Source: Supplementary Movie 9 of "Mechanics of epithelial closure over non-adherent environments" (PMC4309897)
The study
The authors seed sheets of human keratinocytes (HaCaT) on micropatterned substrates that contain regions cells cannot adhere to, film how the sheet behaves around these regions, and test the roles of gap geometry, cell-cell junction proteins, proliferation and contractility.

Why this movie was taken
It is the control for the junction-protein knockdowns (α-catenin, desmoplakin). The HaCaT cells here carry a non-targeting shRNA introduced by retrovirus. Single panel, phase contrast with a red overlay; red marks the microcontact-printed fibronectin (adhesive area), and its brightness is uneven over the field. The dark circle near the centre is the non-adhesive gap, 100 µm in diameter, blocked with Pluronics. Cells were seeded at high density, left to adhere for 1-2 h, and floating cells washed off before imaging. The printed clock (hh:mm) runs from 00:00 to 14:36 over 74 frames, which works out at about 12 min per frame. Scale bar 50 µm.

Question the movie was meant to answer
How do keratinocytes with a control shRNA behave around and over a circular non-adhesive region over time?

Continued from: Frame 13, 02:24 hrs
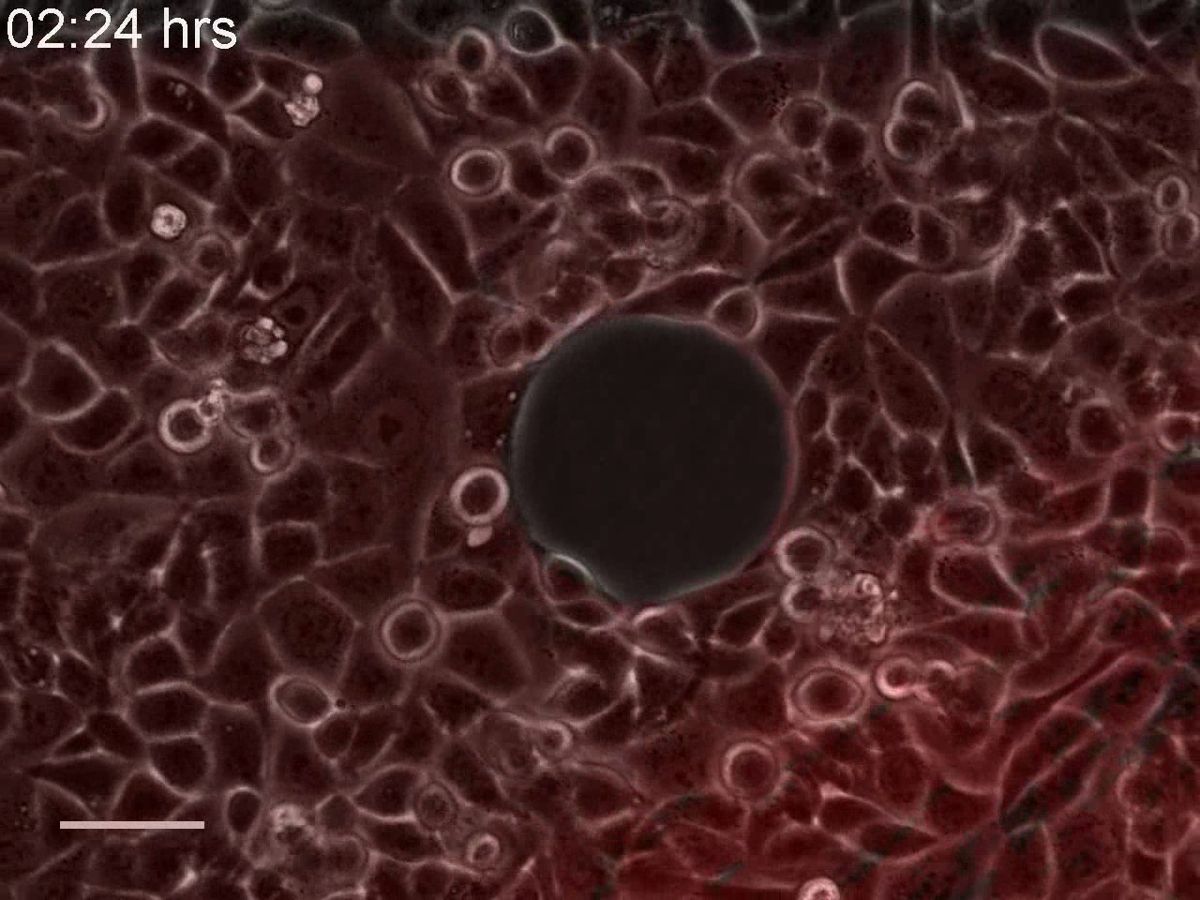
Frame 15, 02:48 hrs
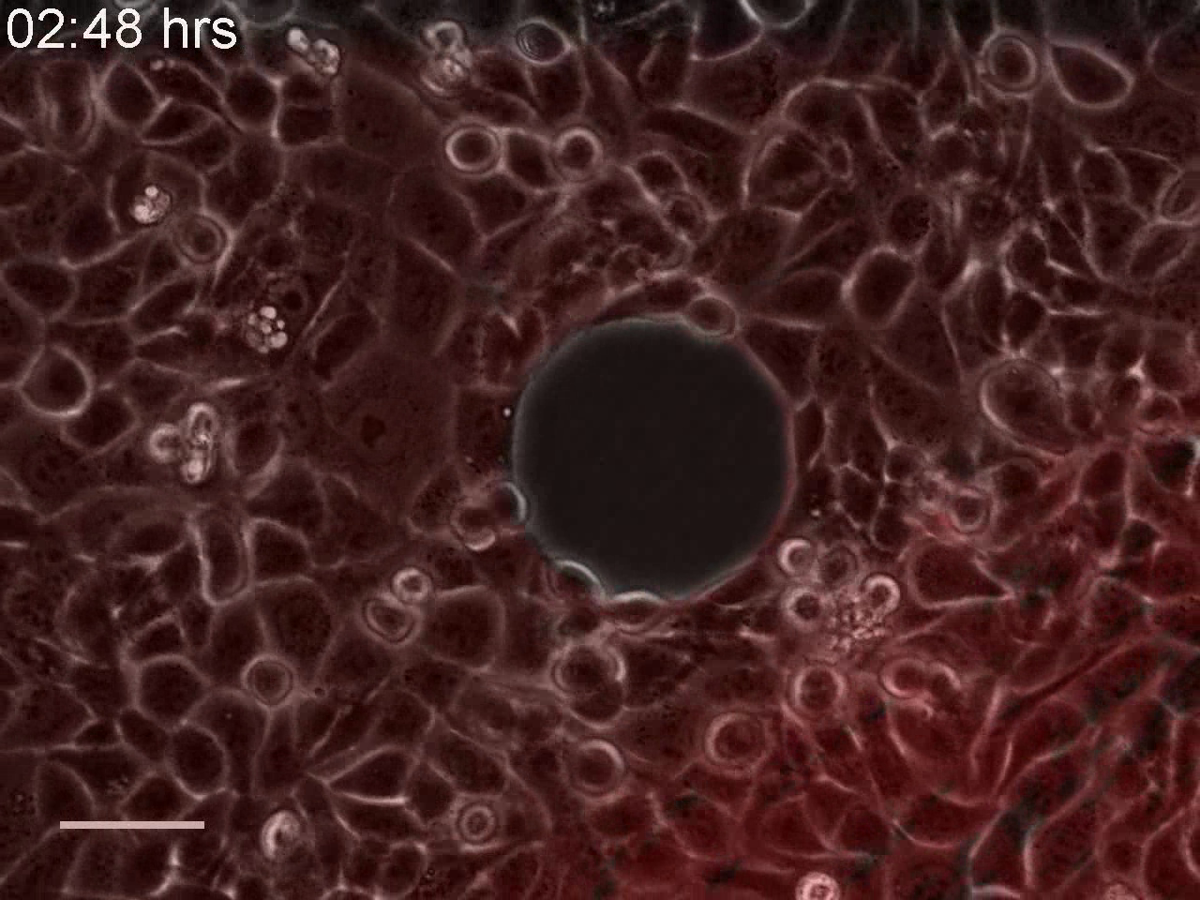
The sheet still holds its edge at the Pluronics boundary, but a cell dividing at the rim now bulges partly over the gap. The round cell beside the left rim split into two bodies within 12 minutes, probably by cytokinesis. The body nearer the gap first protruded over it as a small sphere, then by 02:48 had sunk into a low, phase-bright lip. It probably keeps contact with neighbours or the adhesive rim while its outer side lacks integrin footing. The older lower-left lip persists, a new one has appeared at the bottom, and an oval cell overlaps the upper right rim. These isolated bulges suggest local crowding or rounding rather than a cable pulling the whole edge inward.

Farther from the gap, another round cell became two adjoining bodies, again probably a division. To the gap's right, a large cell has rounded, perhaps entering mitosis. The blebbed cluster near the lower right rim persists, as does the vacuolated cell.

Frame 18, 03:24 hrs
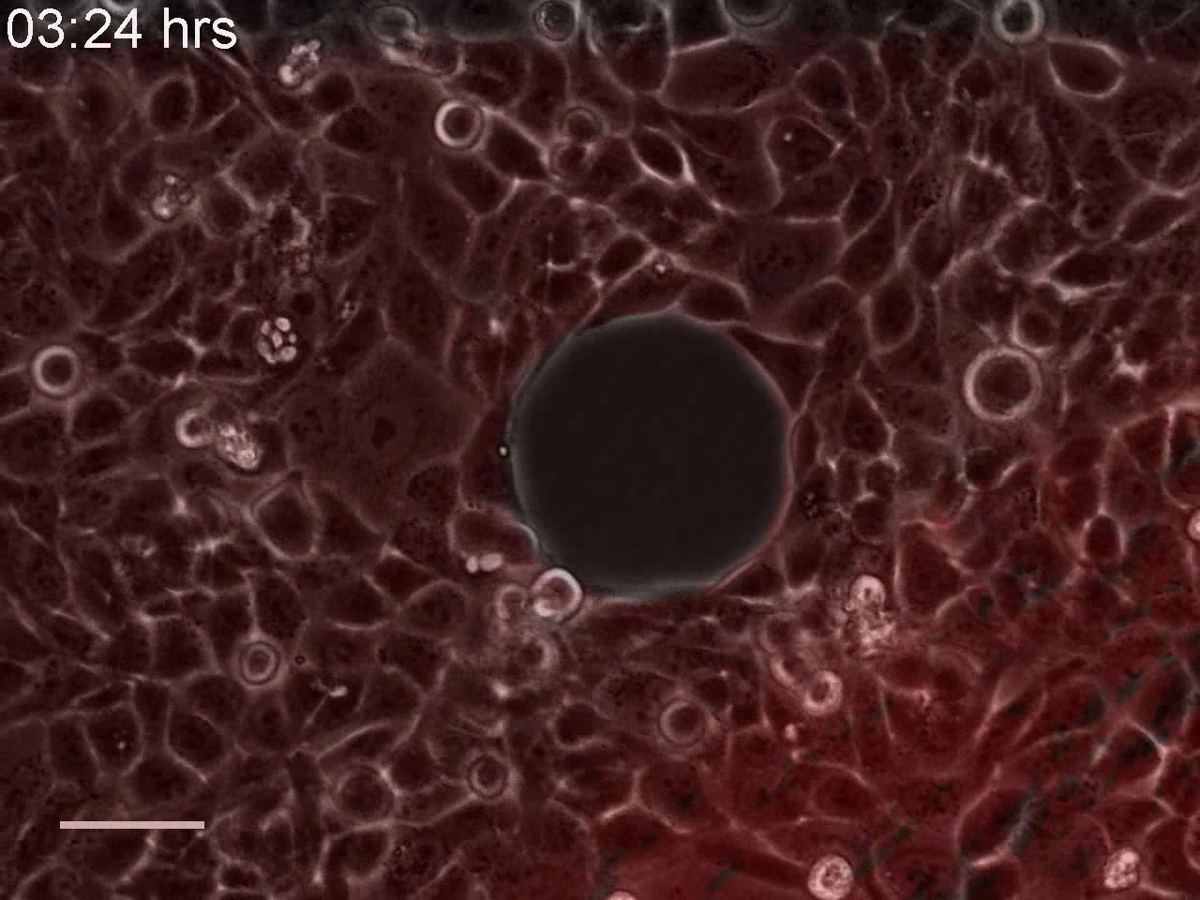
The sheet keeps adding cells on fibronectin, and its bulges at the Pluronics rim come and go without changing the uncovered area. At the bottom, however, the bright lip brightened and then flattened by 03:24 into a thin, straight shelf reaching 3-4 µm past the fibronectin. The oval cell at the upper right rim flattened into the margin, and the left-hand lip shrank. At the lower-left rim, the lip gave way within 12 minutes to two touching refractile spheres, probably daughters of a division, though rounding and detachment could look similar. One has since faded toward the layer, while the other still overhangs the gap.

Away from the rim, the daughter pair below and left of the gap flattened into polygonal neighbours, presumably re-forming integrin adhesions. An elongated cell nearby rounded, became two stacked bodies and lost its round outline within 36 minutes, probably a rapid division. The large cell right of the gap is now fully round but undivided. Loss continues too: the refractile clump left of the gap has turned granular, probably through cell death.

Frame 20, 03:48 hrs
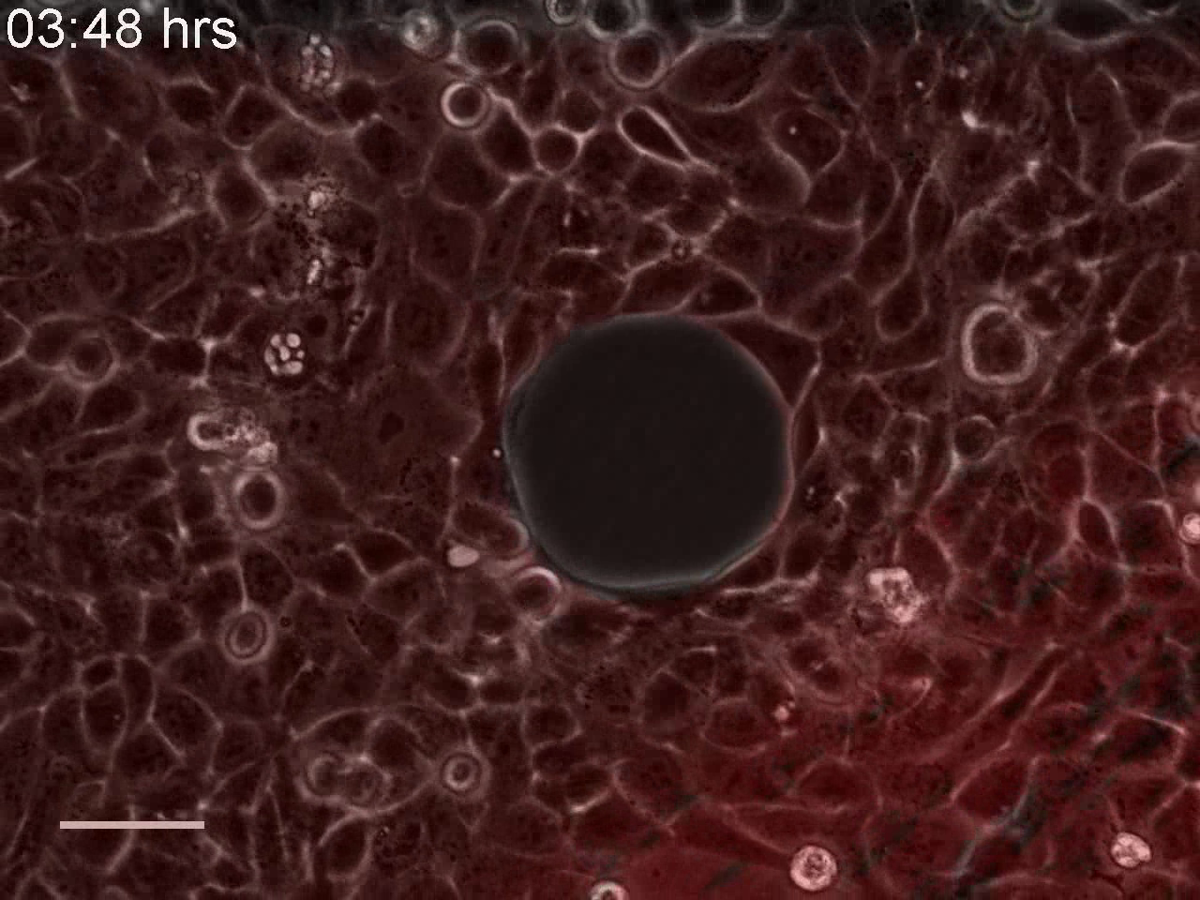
The sheet begins to hold ground beyond the Pluronics boundary. Along the gap's lower side, the thin shelf persists as a smooth edge about 5 µm past the fibronectin by 03:48, and it has spread toward the lower right, where it reaches 3-4 µm. Cells behind it on fibronectin probably support it through their junctions. The rest of the margin stays pinned, and the uncovered area barely falls. The lower flanks look straighter again, which would fit edge tension, though similar facets relaxed earlier. The sphere at the lower-left rim dims and edges back from the gap but stays round.

Mitosis remains the busiest process. Below the vacuolated cell, a polygonal cell rounds up within 12 minutes, probably as its cortical actomyosin contracts and it swells. Farther below, a round cell shows two bodies within one outline by 03:48, consistent with cytokinesis. The large cell right of the gap, still circular at 03:36, becomes squarer and slightly elongated without a clear furrow; it may be entering anaphase, or starting to respread.

Below the gap, two rounded cells flatten into the layer, while the blebbed cluster beside the lower right rim compacts, as expected of a dying cell.

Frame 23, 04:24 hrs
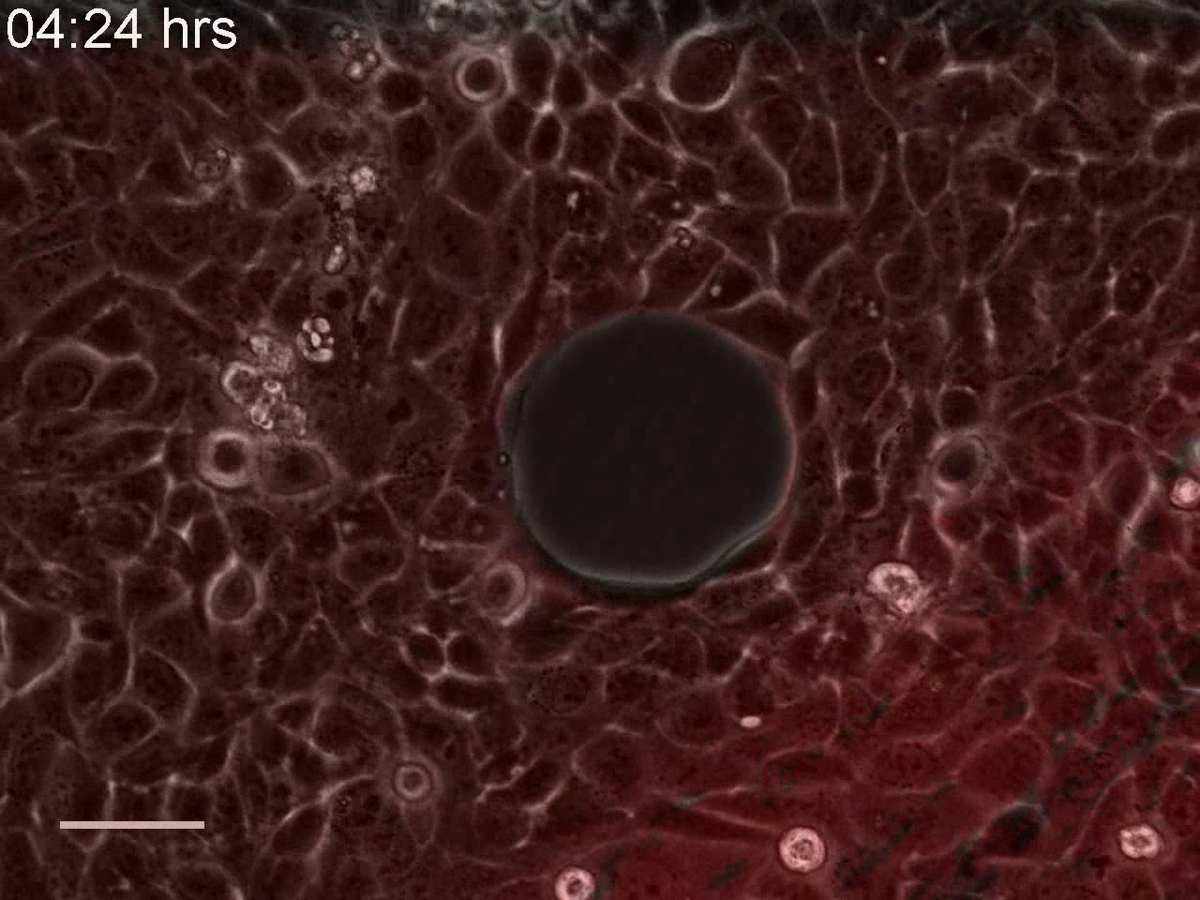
The sheet now keeps a narrow overhang on the Pluronics. Along the lower and lower-right margin the edge stands 6-7 µm past the fibronectin by 04:24, smooth and continuous, while the other margins stay put; the uncovered area has fallen only about 3% since 03:24. Unlike the earlier bulges, this shelf belongs to a row of flat border cells and persists from frame to frame, so it is probably a first, small bridge held by junctions. The sphere at the lower-left rim retreats behind the margin, about 15 µm since 03:24, still round, which fits pulling by neighbours or adhesion away from the gap.

The large round cell right of the gap lost its outline within 12 minutes, and at 04:00 a bright line separates two bodies in its place, so it probably divided rapidly. Below the gap's left side, the two-bodied cell flattened into small polygonal neighbours, supporting division. Three other cells newly round up: one right of the gap, one above it, and one below the vacuolated cell, probably through mitotic cortical contraction.

Beside the vacuolated cell, the granular clump loosens into several bodies, consistent with a dying cell fragmenting.

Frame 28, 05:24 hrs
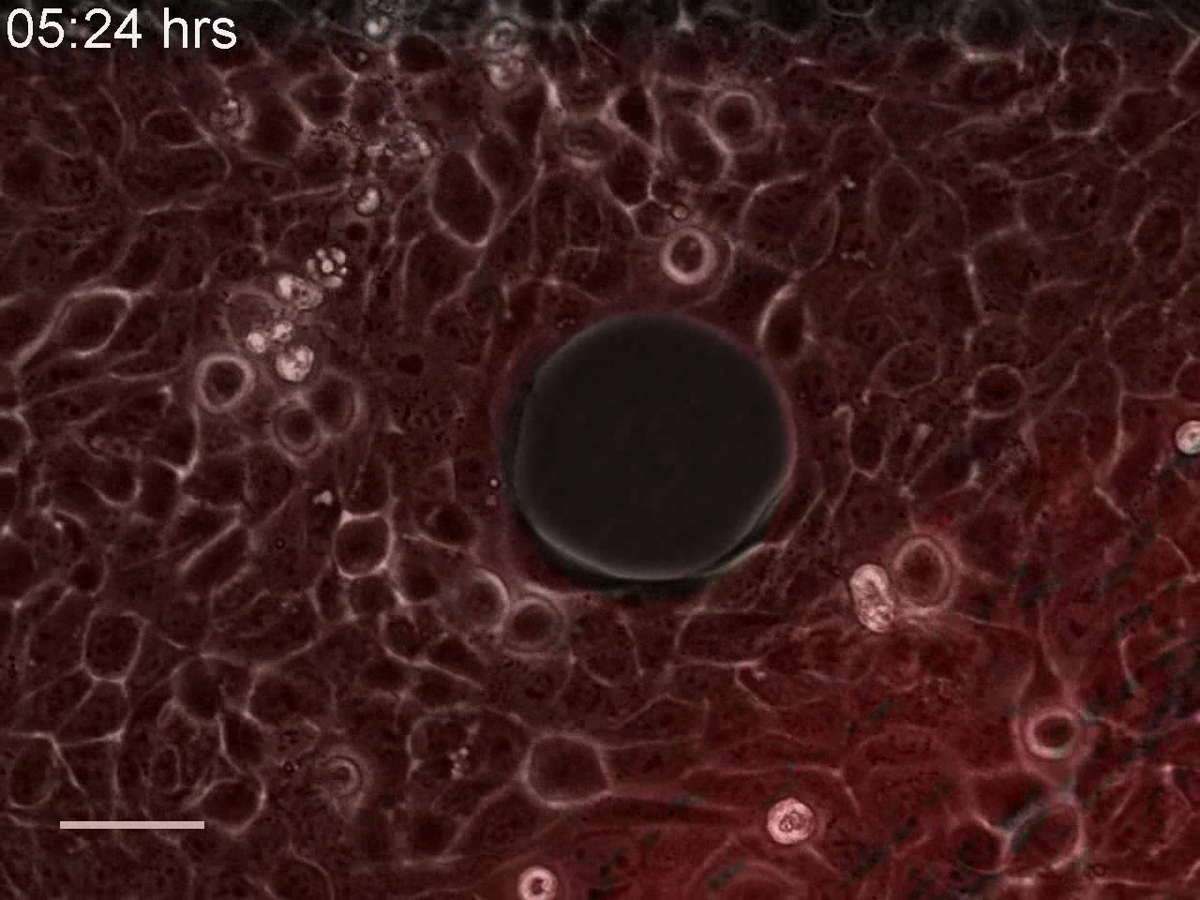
The sheet mostly flows around the gap while its small lower overhang nearly stalls. On the gap's left flank, the vacuolated cell, its round neighbour and the dying bodies travel together by about 25 µm in one hour while the gap stays fixed. Below the gap, a rounded cell moves toward that flank. This probably reflects collective crawling on fibronectin, with junctions sharing traction and loose cells carried along. The overhang stays about 7 µm deep at the bottom and lower right until 05:12, then begins to extend along the lower left; the uncovered area falls by only about 4%.

Division continues: the oval cell beside that round neighbour rounds up, then becomes two adjoining bodies between 05:00 and 05:12, as in cytokinesis. The round neighbour, the cell that rounded below the vacuolated one at 03:36, is still undivided after almost two hours, so it is either delayed in mitosis or not mitotic. Cells just above the gap and to its right also round up, probably for mitosis.

The fragmented clump condenses into compact refractile bodies, supporting apoptosis.

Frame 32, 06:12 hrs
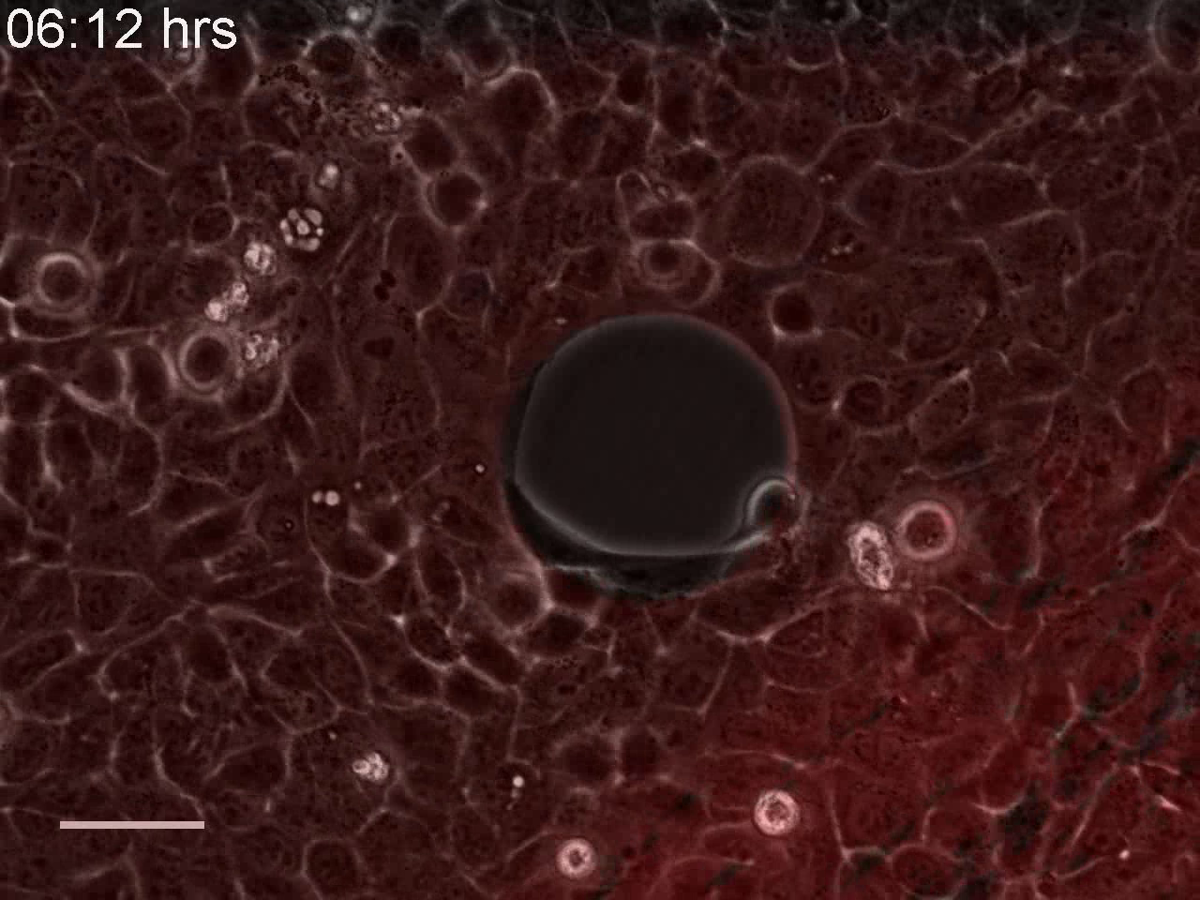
The sheet now extends its overhang across the Pluronics in earnest. Along the gap's lower side, the free edge moves inward in every frame after 05:24, from about 7 to 15 µm past the fibronectin by 06:12, with the lower left following. It leaves a widening dark crescent between the fibronectin boundary and a smooth, nearly straight edge. Since integrins should find little footing there, neighbours on fibronectin probably hold this margin through their junctions. Crowding could push it inward, while actomyosin tension could straighten it, though phase contrast cannot separate the two. At the lower right, a rounded lobe bulges further, from 06:00, possibly a cell or large bleb without outer adhesion.

Division may feed this crowding: a round cell beside the lower-left rim and the round cell just above the gap each become two bodies by 05:48, and a polygonal cell below rounds by 05:36, splits by 05:48 and flattens by 06:12. On the left, the vacuolated cell and dying bodies keep drifting away, so sheet flow continues. Beside the still-undivided round cell, one refractile body breaks up, consistent with apoptosis.

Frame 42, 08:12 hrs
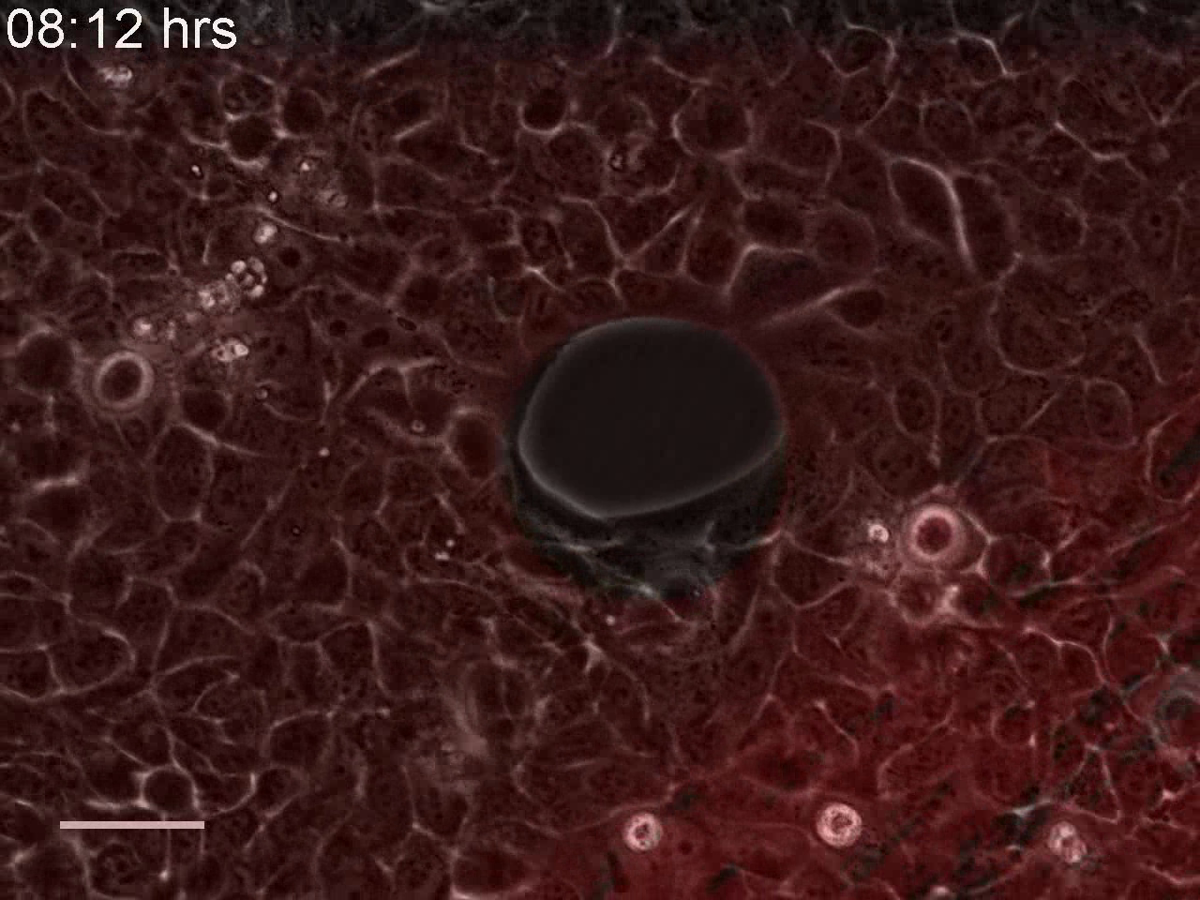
The sheet is now bridging the Pluronics from one side. Its lower free edge advances from about 15 to 31 µm past the fibronectin boundary, while the top and left margins hardly move. Most of the lower gain comes by 07:12; the right edge then swings inward after 07:48. This asymmetry argues against a uniformly tightening purse-string, although local actomyosin tension could keep the edge smooth. Bright borders and strands now span the suspended area, probably stretched cells held through their junctions.

The lower-right lobe proves to be a whole rounded cell: it shifts along the margin at 06:24, and by 06:36 what is probably the same cell sits on the lower boundary behind the advancing edge. It becomes two bodies at 07:48 and loses its outline by 08:12, probably a division. Above the gap, another cell rounds, pinches into a pair around 07:00 and flattens, probably another division. Loose cells on the left shift about 30 µm away from the gap and those below drift about 20 µm rightward, so the bridge grows without a general inflow of loose cells. The persistent round cells on both flanks remain undivided, weakening a mitotic reading.

